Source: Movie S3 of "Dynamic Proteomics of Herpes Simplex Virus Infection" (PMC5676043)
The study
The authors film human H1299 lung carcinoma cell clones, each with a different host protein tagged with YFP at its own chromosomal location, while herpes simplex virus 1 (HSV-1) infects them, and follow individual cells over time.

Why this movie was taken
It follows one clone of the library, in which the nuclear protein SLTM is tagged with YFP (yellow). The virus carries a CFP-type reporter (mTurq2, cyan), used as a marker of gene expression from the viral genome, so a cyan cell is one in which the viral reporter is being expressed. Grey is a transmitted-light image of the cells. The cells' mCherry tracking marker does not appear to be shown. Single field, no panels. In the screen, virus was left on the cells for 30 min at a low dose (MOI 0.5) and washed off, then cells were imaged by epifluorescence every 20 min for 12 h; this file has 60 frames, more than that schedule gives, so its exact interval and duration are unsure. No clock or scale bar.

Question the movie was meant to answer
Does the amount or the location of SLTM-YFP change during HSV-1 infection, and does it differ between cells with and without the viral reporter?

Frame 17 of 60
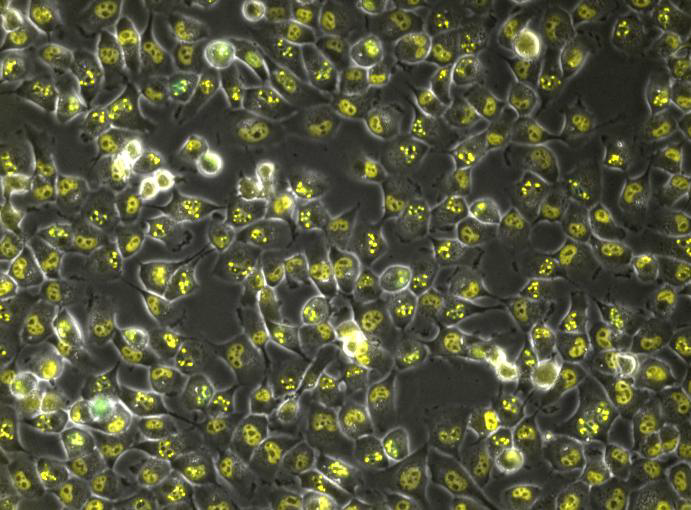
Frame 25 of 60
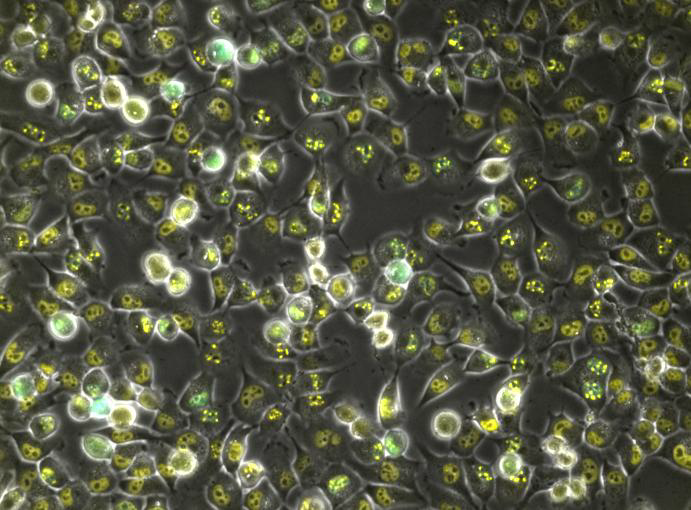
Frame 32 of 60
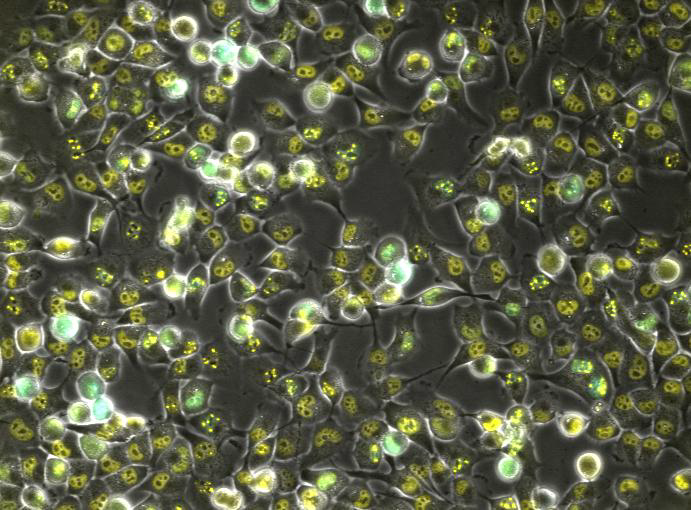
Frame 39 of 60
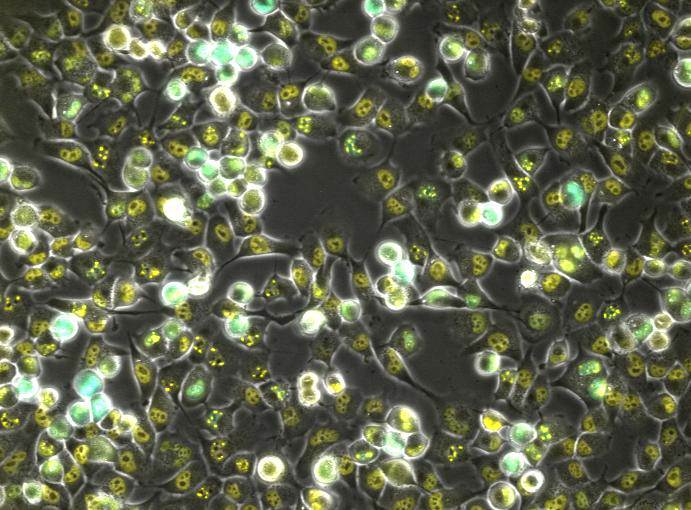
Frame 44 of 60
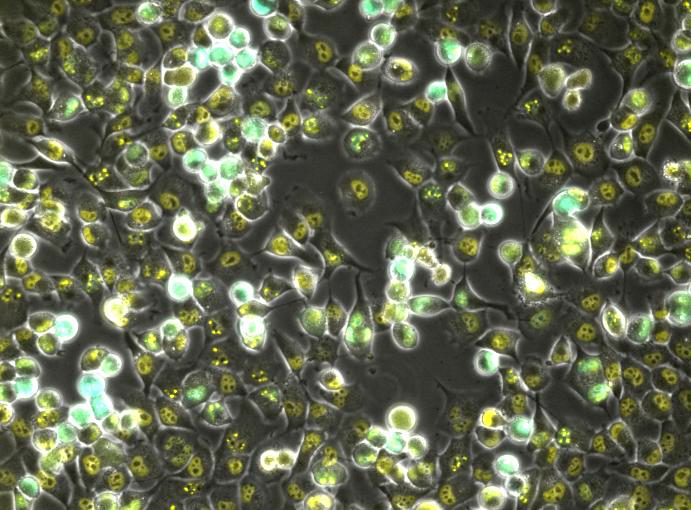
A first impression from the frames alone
A durable class of flat cells keeps a few coarse, bright SLTM foci with little or no reporter. Seen: one or two neighbouring flat nuclei show large separated dots and almost no nucleoplasmic SLTM from about frame 14 to frame 58. They stay spread while others become reporter-bright and round. Many reporter-positive nuclei look different, with more and finer dots set in mTurq2-filled nucleoplasm. Established: splicing speckles become larger and rounder when transcription or splicing is inhibited. Inference: these may be stalled or abortive infections in which early viral factors shut down host transcription but expression does not progress, so SLTM could mark infections that the reporter misses.

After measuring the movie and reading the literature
A few dotted nuclei never light the reporter
In herpes-exposed cells a nuclear protein gathers into bright dots before the virus's fluorescent reporter shows; most dotted cells later light up, but four cells kept their dots for 27 to 46 of 60 frames without doing so, and in two others the dots faded without the reporter appearing, returning later in one of them.

What cannot be answered here comes first: the film has no stain for viral proteins or genomes, so whether its dark, dotted cells are infected is inference.

SLTM normally fills the nucleus, sparing the nucleoli. From about frame 8, nucleus after nucleus condenses it into bright dots; detections rise from 9 at frame 7 to 89 at frame 14, when few carry reporter (2% in frames 7-10, 16% in 11-14). Coarse dots without cyan are thus the ordinary early state. The paper half says so: Fig 7A shows a cell with dots at 3 h but clear CFP only at 9 h, and its text mentions dots in ICP8-negative cells.

The reader noticed the tail. Of 85 dotted tracks starting in frames 7-24, 43 became positive while tracked. I followed the other 42 to the end. At least nine end clearly green, and many round up or cannot be followed. Three keep dots at background reporter for 30 to 46 frames (198, 313, 238), and a fourth, starting later, for 27 (464). The same measure reads +12 to +18 in positive dotted nuclei. Similar YTHDC1 cells appear in Movie S4 by eye.

Two parts of the claim weaken. A lower-right cell fitting the description (300) is faintly positive: its reporter rises then falls. And dot number and size barely differ between dark and positive nuclei.

Following cells also showed that dots can fade. Cell 220 forms sharp dots at about frame 11, looks normal at 25-31, then forms them again from about 33-39 to 58, always without reporter. Cell 340, with finer dots, fades by about frame 48 and stays normal. Other dotted nuclei keep their contrast in those frames, so focus and bleaching do not explain it. The return in 220 rules out simple lasting recovery there; repeated exposure to virus, fluctuating ICP0 or a virus-free cause remain open.

The best reading is that dots mark early viral activity, probably ICP0, since virus lacking ICP0 gives no rise, and that a few infections stall. A slow or dim reporter is a serious rival, and Fig 7C's flat CFP-negative mean says such cells are few. The host shut-off mechanism is untested. Abortive HSV-1 infection is already established (PMC6570482); what I did not find in print is lasting or fading SLTM dots in reporter-negative cells. Fixing such cells straight after filming and staining ICP0, ICP4 and genomes, with a mock film beside it, would decide.

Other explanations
1. Slow or weak infection with reporter below display sensitivity, about 0.3. For: Fig 7A follows a cell with foci at 3 h, barely visible CFP at 6 h, clear CFP at 9 h; paper lag times spread from about 1.5 to 9 h; cell 300 and cell 209 are faint; at least 9 of the 42 'dark' tracks end green. Against: 198 and 313 stay at background for over 40 frames.
2. Virus expressing genes without its reporter, about 0.1. For: CFP follows ICP4 imperfectly, r=0.86 in 60 cells. Against: nothing direct either way.
3. Virus-independent foci (stress, cell cycle), about 0.1. For: fading and return in 220, finer foci in 340, no mock movie. Against: appearance is bunched after infection, and Fig 7E shows no rise with delta-ICP0.
4. Imaging artefact: rejected for the foci (shifts at most 3 px, diffuse nuclei in the same frames) and for fading in 220 and 340 (other foci nuclei keep cv). Late alternate frames are defocused, so single-frame loss of foci is not used.

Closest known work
PMC5676043 (source, opened) is nearest: same foci, same ICP0 need, foci before ICP8. Left as new: single-cell fates, i.e. 4 cells with lasting foci and no reporter and 2 with fading foci. PMC6570482 (opened at passages): abortive HSV-1 infection is common at single-cell level and most exposed cells have some viral transcripts; ICP4-YFP and scRNA-seq, and my word search returned no SLTM match. PMC8531360 (opened at passages): HSV-1 redistributes SRSF2 speckle and paraspeckle parts in HeLa; no SLTM, no fate tracking in those passages. Abstracts only: PMC4511656, PMC3174244, PMC7303953 (ICP0 and SUMO-conjugated proteins), PMC13089877 (ICP27 and splicing).

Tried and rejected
First strip montage used the wrong track index. Strict detector missed many nuclei; the relaxed one has false positives (48 detections at frame 1), so population counts are approximate. Automatic reversal calls (182, 188, 222, 268, 407) not accepted: rounding, green tint, identity swaps or persistent dots. The automatic dark count (22 of 51 tracks held 15 frames or more) is not used as a fraction, since at least 9 of the 42 dark tracks later turn green. My earlier reading that cell 220 recovered a normal pattern for good was wrong: following it to frame 60 shows foci returning. Separate dot morphology for dark cells: tested, tiny effect.

